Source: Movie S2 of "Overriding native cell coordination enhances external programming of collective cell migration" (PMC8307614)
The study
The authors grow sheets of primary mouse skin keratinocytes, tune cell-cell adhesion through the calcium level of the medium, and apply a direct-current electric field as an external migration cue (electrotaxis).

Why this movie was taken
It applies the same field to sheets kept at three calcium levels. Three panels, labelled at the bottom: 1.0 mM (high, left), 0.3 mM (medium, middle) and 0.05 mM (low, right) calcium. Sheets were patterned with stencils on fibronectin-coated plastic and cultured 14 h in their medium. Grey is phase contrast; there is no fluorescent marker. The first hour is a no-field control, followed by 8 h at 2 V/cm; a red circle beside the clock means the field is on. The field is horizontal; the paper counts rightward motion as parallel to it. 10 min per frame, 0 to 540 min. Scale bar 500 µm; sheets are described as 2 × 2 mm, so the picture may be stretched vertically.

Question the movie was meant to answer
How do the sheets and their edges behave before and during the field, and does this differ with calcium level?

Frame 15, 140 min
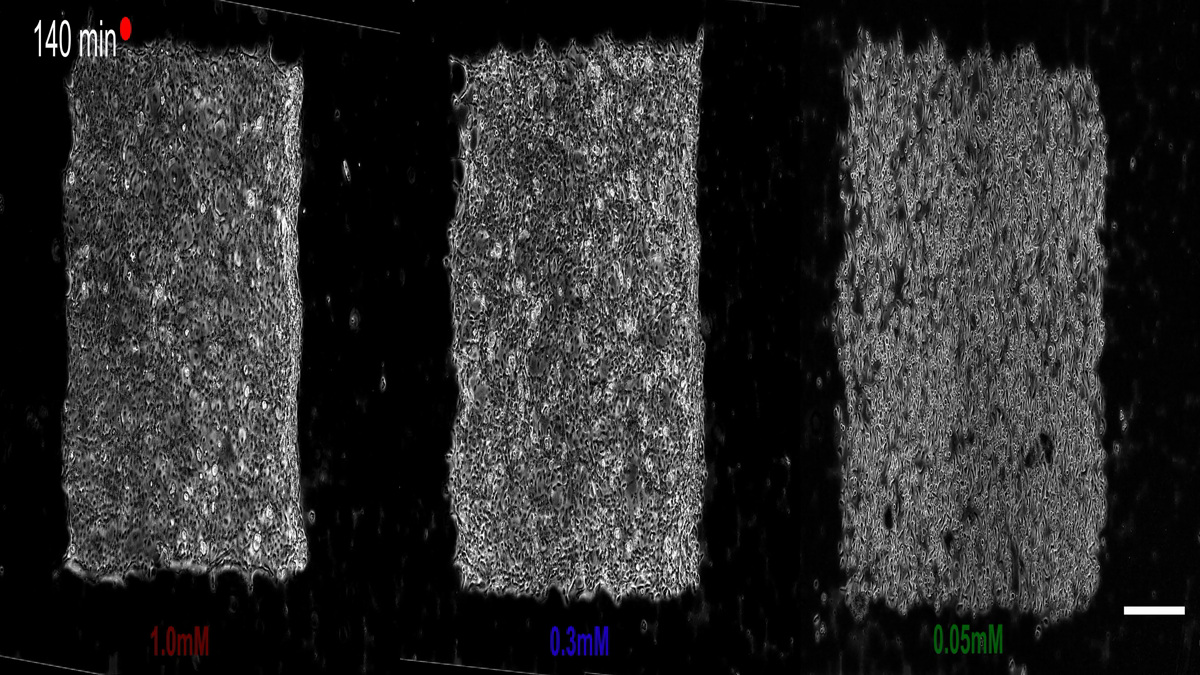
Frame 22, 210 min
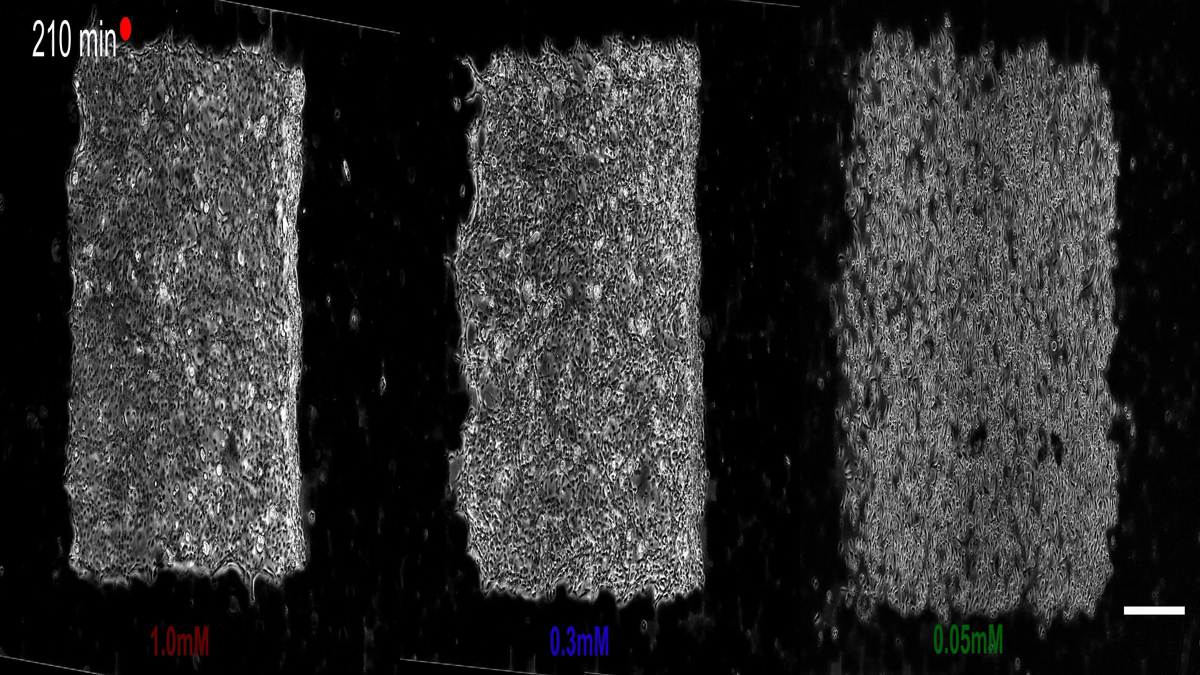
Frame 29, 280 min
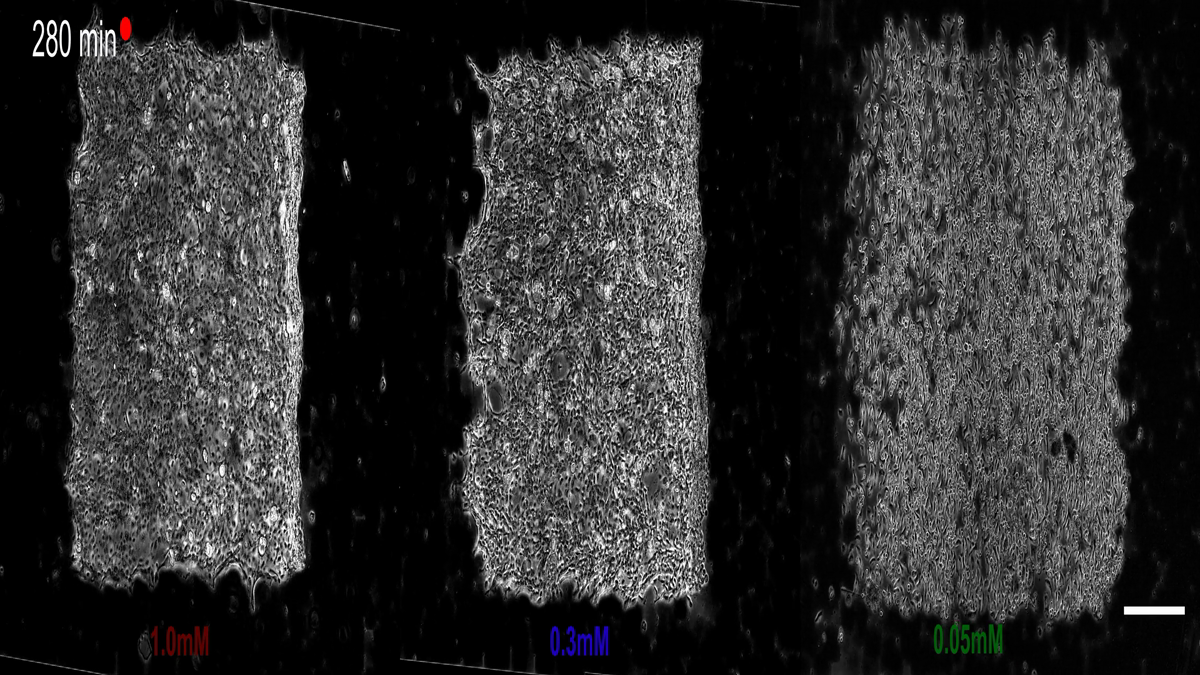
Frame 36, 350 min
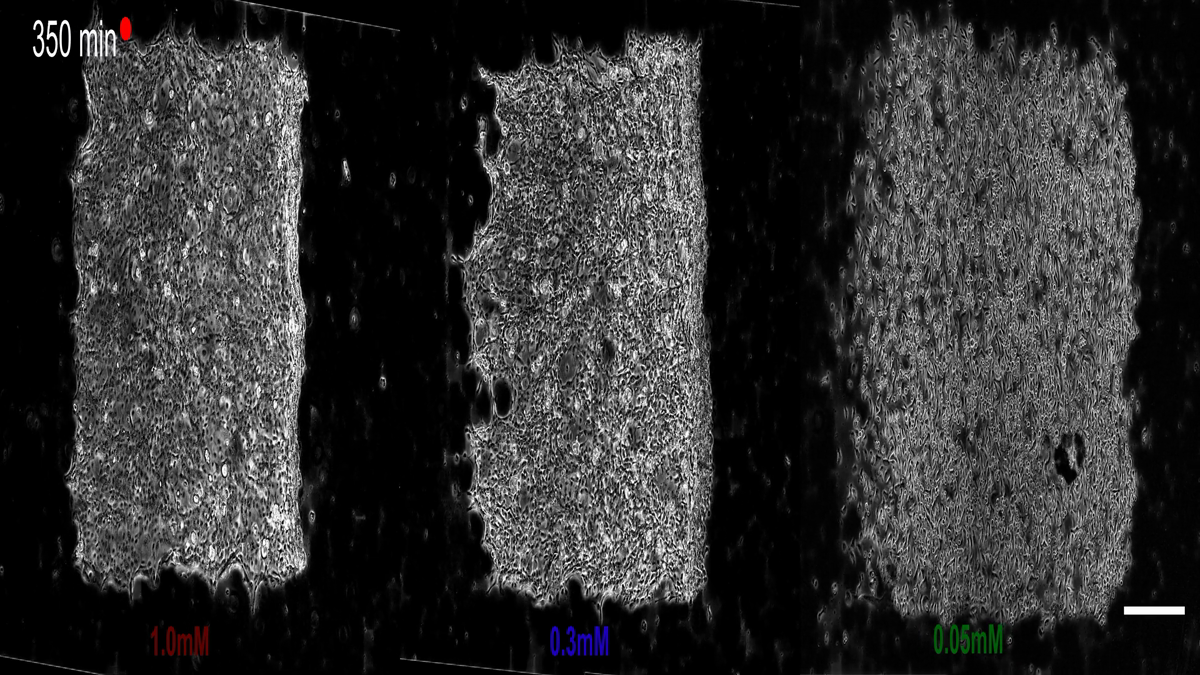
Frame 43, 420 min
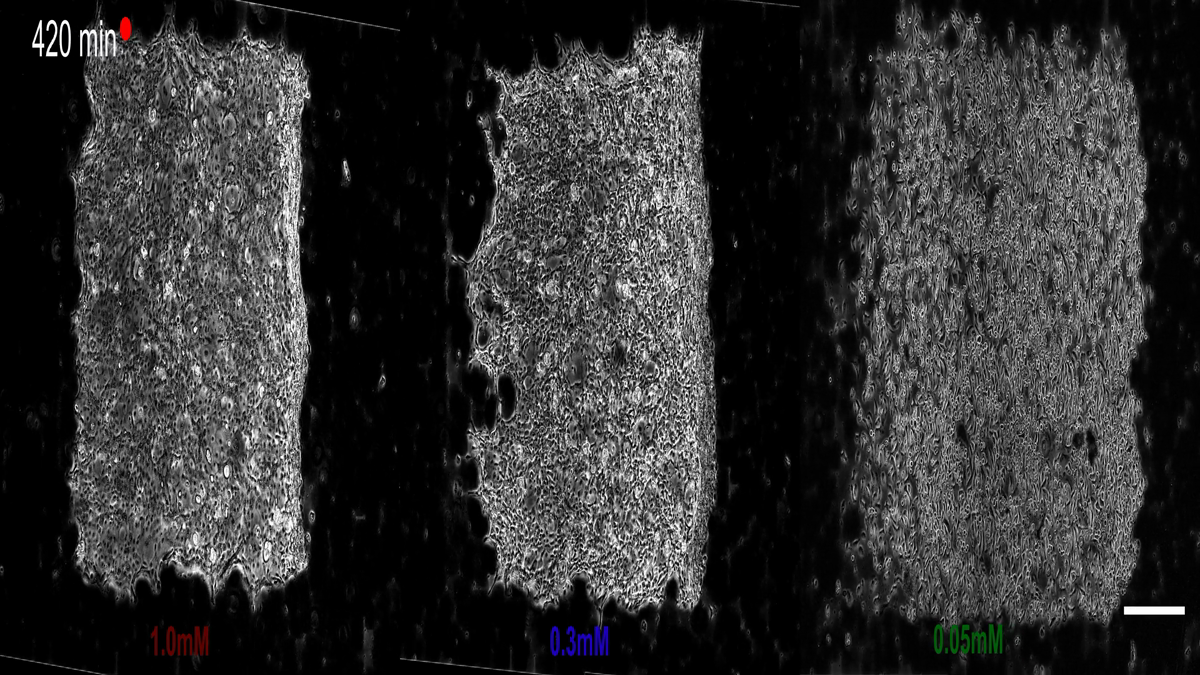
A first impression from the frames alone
Several hundred micrometres of tissue flow into a front that gains only about 100 µm. The notes put mid-sheet displacement at about 450-600 µm, while the front ends 60-140 µm past its starting line. The missing length must go into compaction, stacking, extrusion, death or flow along the front. The band behind the edge looks denser and more finely textured late in the movie, but this does not show which sink dominates.

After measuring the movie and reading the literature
Skin-cell sheet crowds into its own stalled front
In an electric field, the middle of a mouse skin-cell sheet moves nearly 600 µm forward while its front edge gains only about 100 µm, so the tissue behind the front is shortened to about two-fifths of its original length, but the movie cannot show whether cells are packed tighter, stacked or lost.

What cannot be tested comes first. The movie has no z-sections, nuclear label or late death dye, so where the tissue goes over 8 h stays open. That it converges on the front is clear.

In the 0.3 mM sheet the front pulls back about 50 µm after the field comes on, then creeps to a net gain of about 100 µm. Tissue that starts 800 µm behind it moves 575 µm and ends 321 µm behind it. The rear half is stretched 1.1 to 1.6-fold, so edge positions alone hide most of the rearrangement.

The stated refuter was that texture motion exaggerates cell motion. Synthetic shifts were recovered and bright landmarks moved 0.96-0.99 of the PIV distance. In Movie S3, 43 of 54 EthD-1-positive spots, a separate channel, could be followed for 2 h and moved with the PIV to a median 1.8 µm, though a few hardly moved. Landmarks nearest the S2 front sometimes moved less than PIV (152 vs 182 µm, n = 4), so the steepest local ratios are not used. The authors' nuclear check covers 1.0 and 0.05 mM, not 0.3 mM, and slip between layers is not excluded.

Convergence appears in 3 of 3 untreated 0.3 mM sheets and 7 of 9 field-exposed sheets measured. The two exceptions are the sheets whose fronts advance freely (0.05 mM; 0.3 mM + DECMA), and the one no-field sheet measured shows none.

Sideways flow accounts for about 1% or less. Death is real but, in one sheet at 2 h, covers 27% of the outer 50 µm, 11% of the next 50 and about 2% beyond, while the outer 200-400 µm have shortened two-fold. SI Fig. S6 agrees on one front peak, though its axis unit is unclear. Compaction is therefore the likeliest early sink, by inference: my S2 density count failed its control and the S3 count is only directional.

The source paper plots the ingredients: velocity kymographs in Figs 2A, 4D and SI Fig. S5, edge displacement in Figs 1G, 3B, 3E and 4F, edge death in Fig. 3A. It speaks of retraction and collapse but, by text search, never of accumulation or stacking. MDCK studies already report faster bulk and strain maps. This is a real, repeatable quantitative extension of plotted data, of moderate interest.

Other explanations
1. Texture displacement exceeds cell displacement (stated refuter). Against: checks, matched tissue and edge in 0.05 mM, authors' PIV versus nuclear tracking (SI Fig. S3, opened; 1.0 and 0.05 mM only, not 0.3). For: landmarks and EthD-1 cells may lie above the basal layer, so slip between layers is not excluded; PIV read 20% high for 4 landmarks near the front. 5%.
2. Drift or registration: checks. Under 1%.
3. Flow along the front: about 1% or less. 2%.
4. Death is the dominant sink: real, but outer 50-100 µm at 2 h in one sheet. SI Fig. S6 (n = 5, opened) also shows one leading-edge peak; its x axis is labelled 0-130 µm although said to cross the whole monolayer, so if the unit is really a bin the band could be wider than I measured. 18%.
5. Stacking or extrusion dominant by 8 h: brighter band fits, no z data. 30%.
6. Uniform shrinkage: rear half stretches while the front part shortens. Under 2%.

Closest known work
Nearest: the source, PMC8307614 (opened): same data, fast interior, stalled edge and edge death all plotted. Left as new: the followed-tissue balance (800 µm shortened to 321 µm, rear stretched), exclusion of sideways flow, and dye-cell confirmation of the interior motion.
PMC10925272 (opened at passages): MDCK, bulk fastest and edges less responsive, density profiles at leading and trailing edges; other cells, and no edge retraction in what I read.
PMC8962779 (opened at passages): MDCK strain-rate kymographs of stretch and compression and edge tug-of-war; no several-fold front shortening in what I read.
PMC11186957 / PMC10896364: search openings only. Four searches found no paper on where keratinocyte tissue goes behind a collapsed electrotactic front; weak evidence of absence.

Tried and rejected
Dark-spot density in S2: failed its positive control, dropped. Same in S3: reads a 2-fold squeeze as 1.21, so only direction is usable. Shortening ratios from starts within 400 µm of the S2 front: not relied on. Sideways flow and drift: rejected. Sheet top and bottom in a check were clipped and not used. Trailing-edge value for S5 0.3 mM (24 µm) is set by strands left behind and not used. The -12 and -18 px background estimates for the first frame pairs are correlator failures in an empty strip before the field. Movies S4, S7-S10 not opened.

